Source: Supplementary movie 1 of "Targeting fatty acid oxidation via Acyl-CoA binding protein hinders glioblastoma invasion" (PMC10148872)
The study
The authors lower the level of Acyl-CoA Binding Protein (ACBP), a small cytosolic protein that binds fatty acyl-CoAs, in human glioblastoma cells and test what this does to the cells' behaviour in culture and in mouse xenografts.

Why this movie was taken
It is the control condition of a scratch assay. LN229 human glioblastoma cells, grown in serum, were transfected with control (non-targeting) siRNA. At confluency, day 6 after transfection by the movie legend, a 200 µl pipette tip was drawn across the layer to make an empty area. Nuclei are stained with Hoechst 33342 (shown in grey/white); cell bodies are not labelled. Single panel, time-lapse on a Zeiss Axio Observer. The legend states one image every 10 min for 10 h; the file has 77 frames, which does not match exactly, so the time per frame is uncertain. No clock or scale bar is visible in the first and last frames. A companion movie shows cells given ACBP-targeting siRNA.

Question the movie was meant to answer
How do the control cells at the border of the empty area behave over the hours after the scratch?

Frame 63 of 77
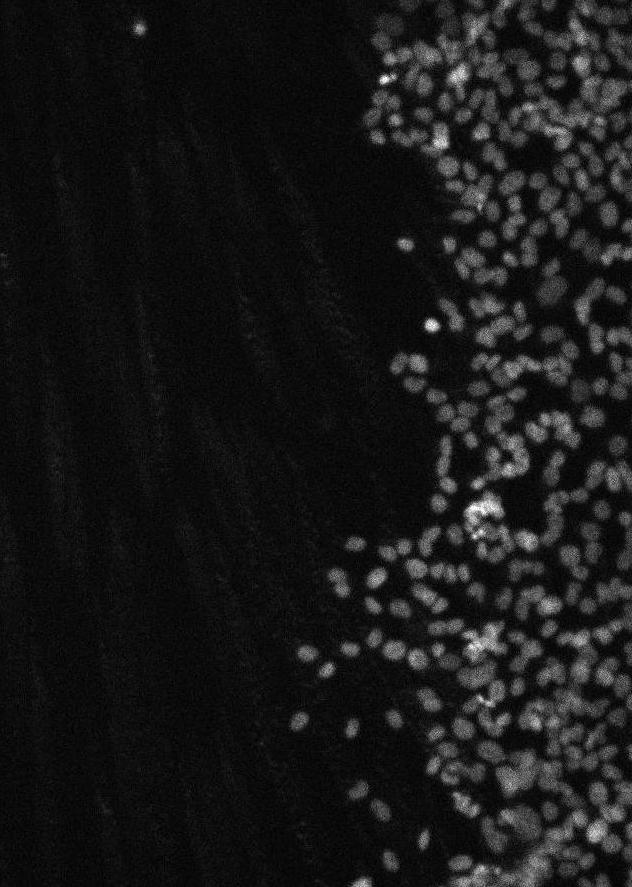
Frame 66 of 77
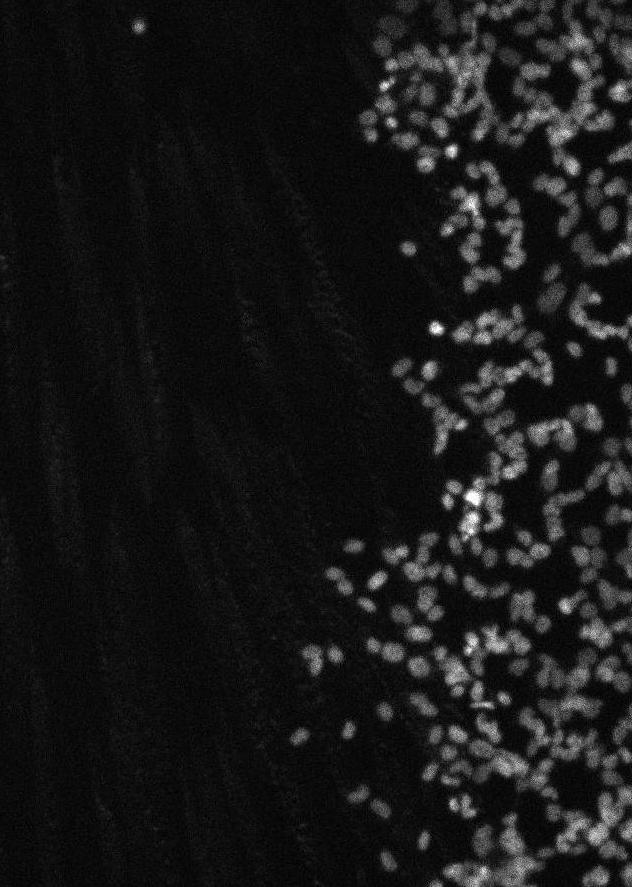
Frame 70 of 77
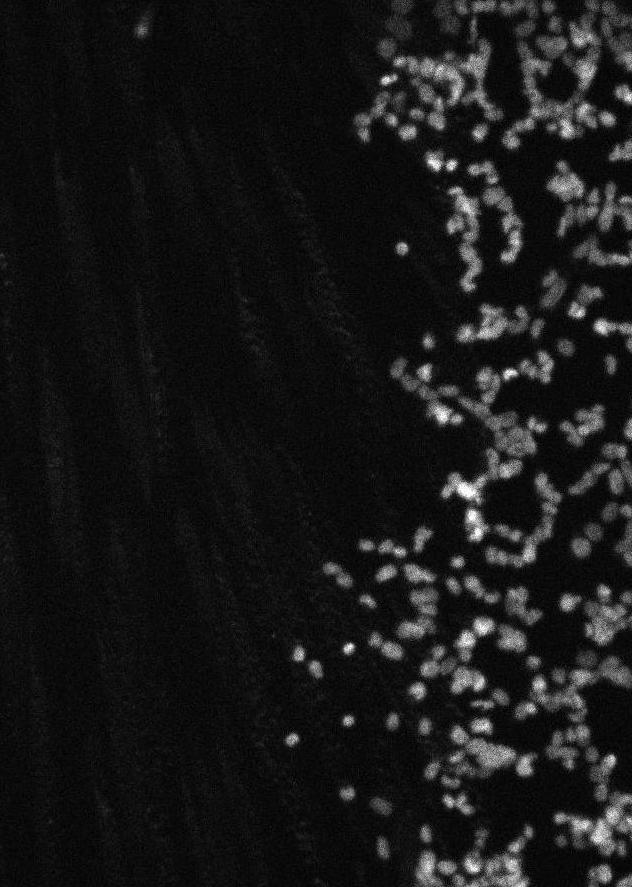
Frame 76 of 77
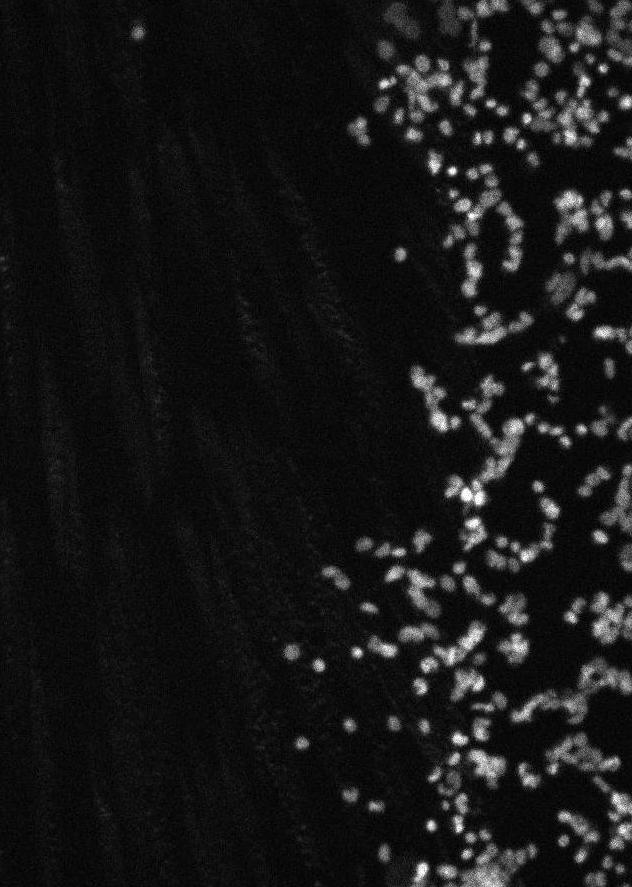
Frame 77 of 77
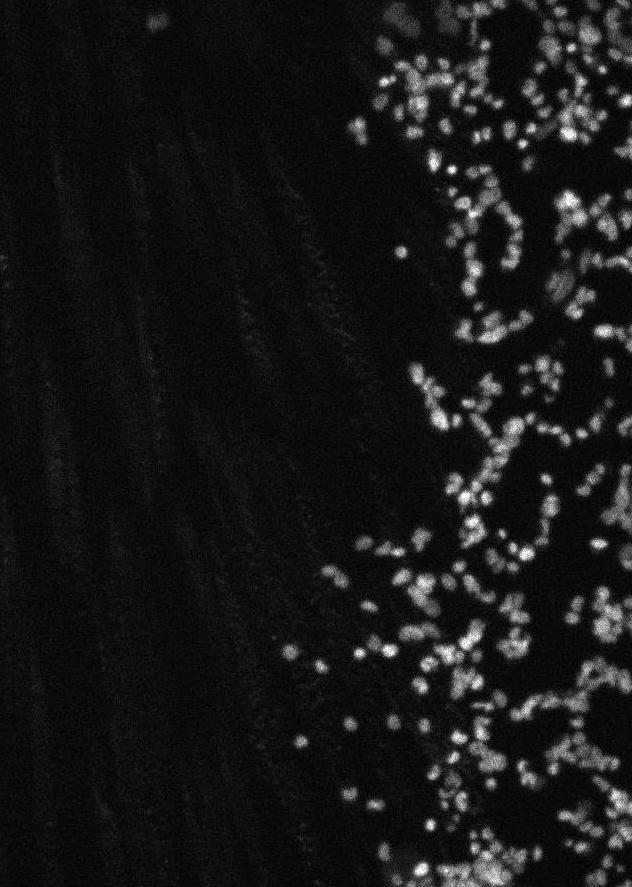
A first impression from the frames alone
Compaction runs in an order: isolated nuclei first, strand nuclei later. Lone front nuclei become compact by about frames 68-70, while many strand nuclei become small and beaded only around frames 74-77. Pulling by neighbours cannot explain the lone cells. Neighbour contact may delay nuclear shrinkage, or isolated cells may be more exposed to a shared stress. Overlap in strands could also hide early shrinkage.

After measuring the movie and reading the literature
Lone nuclei do not reliably shrink first
As the control cell layer collapses late in the movie, eight of eight hand-followed lone nuclei shrink by about frame 71, but 8 of 20 crowded nuclei that could be followed also start by frame 68, so an order set by neighbour contact is not shown.

The test this claim needs, lone against non-overlapping crowd nuclei, came out mostly against a strict order; the tests of cause (replicate wells, osmotic or light step, strand cutting) cannot be run on these files.

The control layer advances until about frame 60, then tears into holes and strands while nuclei become small and bright. Eight of eight hand-followed lone nuclei at the lower front compact: area falls by 25-63%, peak rises, total Hoechst stays within 0.79-1.18 of baseline. This is compaction, or rounding seen from above, rather than bleaching. Onsets are 66-71, median 68. Visible neighbour pulling is not needed for these eight, though unlabelled cell bodies leave thin contacts possible.

Crowd nuclei do look later. Low-contact crowd objects that are small rise from under a tenth at frames 66-68 to 58% at frame 77, and 51 crowd beads emerge at median 74 against 68 for five lone beads. But only five of those 51 show a clean shrinkage step, so separation of overlapped nuclei contributes.

Among 20 crowd nuclei whose total signal stays near constant, eight start by frame 68, eleven by 71, and five never qualify. Median onset does not differ from the lone eight (70 vs 68, p=0.49), nor does half-way time (68.5 vs 69.5, p=0.51), and across 28 tracks onset is unrelated to neighbour number (rho 0.035). Nuclei with at most one neighbour include a late one and two that never compact.

Evidence against my reading: all eight lone but only 11 of 20 crowd nuclei have begun by frame 71 (p=0.029, cut chosen afterwards), and the montage shows some crowd nuclei condensing at 75-77 although dated earlier automatically. Tracks miss most strand nuclei, so a modest delay is not excluded.

The knockdown field neither collapses nor compacts broadly (3 of 49 tracks), so it cannot repeat the order. With one control field, genotype and a well accident cannot be separated.

The paper plots only migration area; Fig. 2A's 10 h panel is uncollapsed. Supplementary Figs 1 and 2 do not show the assay. Rounding after adhesion loss is known, as are contact-dependent survival and Hoechst or light damage. Best account: scattered single-cell timing in a shared collapse, its order exaggerated by overlap (about 0.55); the cause is unmeasured.

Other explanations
1. Contact or strand tension delays compaction. For: bead emergence 74 vs 68 (51 vs 5 beads), 8/8 vs 11/20 begun by 71, crowd nuclei visibly late in the montage. Against: rho 0.035 in 28 tracks, 8/20 crowd early, no half-way lead. Not tested by any perturbation. About 0.2. 2. Position or exposure at the front, not contact. For: all 8 hand-followed nuclei lie in the lower front, so position and isolation are confounded. Against: no x or y trend in 49 tracks, a weaker set. About 0.15. 3. Focus, bleaching or display artefact alone. For: both movies show a brightness dip at frames 51-54. Against: integrated signal near constant while area falls 25-63%, knockdown stable at the same frames. About 0.05. 4. Neighbour pulling is the only cause of compaction. Against: 8/8 lone nuclei compact. For: thin cell contacts cannot be excluded, cell bodies are unlabelled. About 0.05.

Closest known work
Nearest opened: PMC10165398 (passages read). Same: interphase cells round actively after partial adhesion loss, and the text notes rounding after losing substrate and/or neighbours. Different: HeLa with Accutase, no isolated-versus-strand timing of nuclear compaction in the passages read. Left as new: only a possible timing difference, not established here. PMC2222748 (opening part read): contact keeps colonic adenoma cells alive after detachment; no nuclear time course in the part read. PMC11468280 (passages) and PMC12738901 (passages): Hoechst or near-UV harm, no neighbour test in those passages. PMC11567556 (passages): light damage in organoids. PMC5507932 (search abstract only): cytoskeleton and nuclear state. Searches in checks found no paper on this order; absence from a title and abstract search is weak evidence.

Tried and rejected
First watershed tracking: crowd integrated signal rose to 1.6x, so overlap contaminated it. Half-max area by contact class: confounded by packing; showed no isolated-first order. 49-track onset: included failed segmentations; no neighbour relation. Integral-conserving tracks: best available, but survivor-biased, some tracks visually imperfect, and the automatic date sometimes precedes visible condensation. Hand-picked lone nuclei are few, chosen by eye from one region and partly overlap the automatic low-neighbour set. Bead back-tracing: gives the order but mixes separation with shrinkage. Frame-71 cut: p=0.029, post hoc, not supported by half-way time.

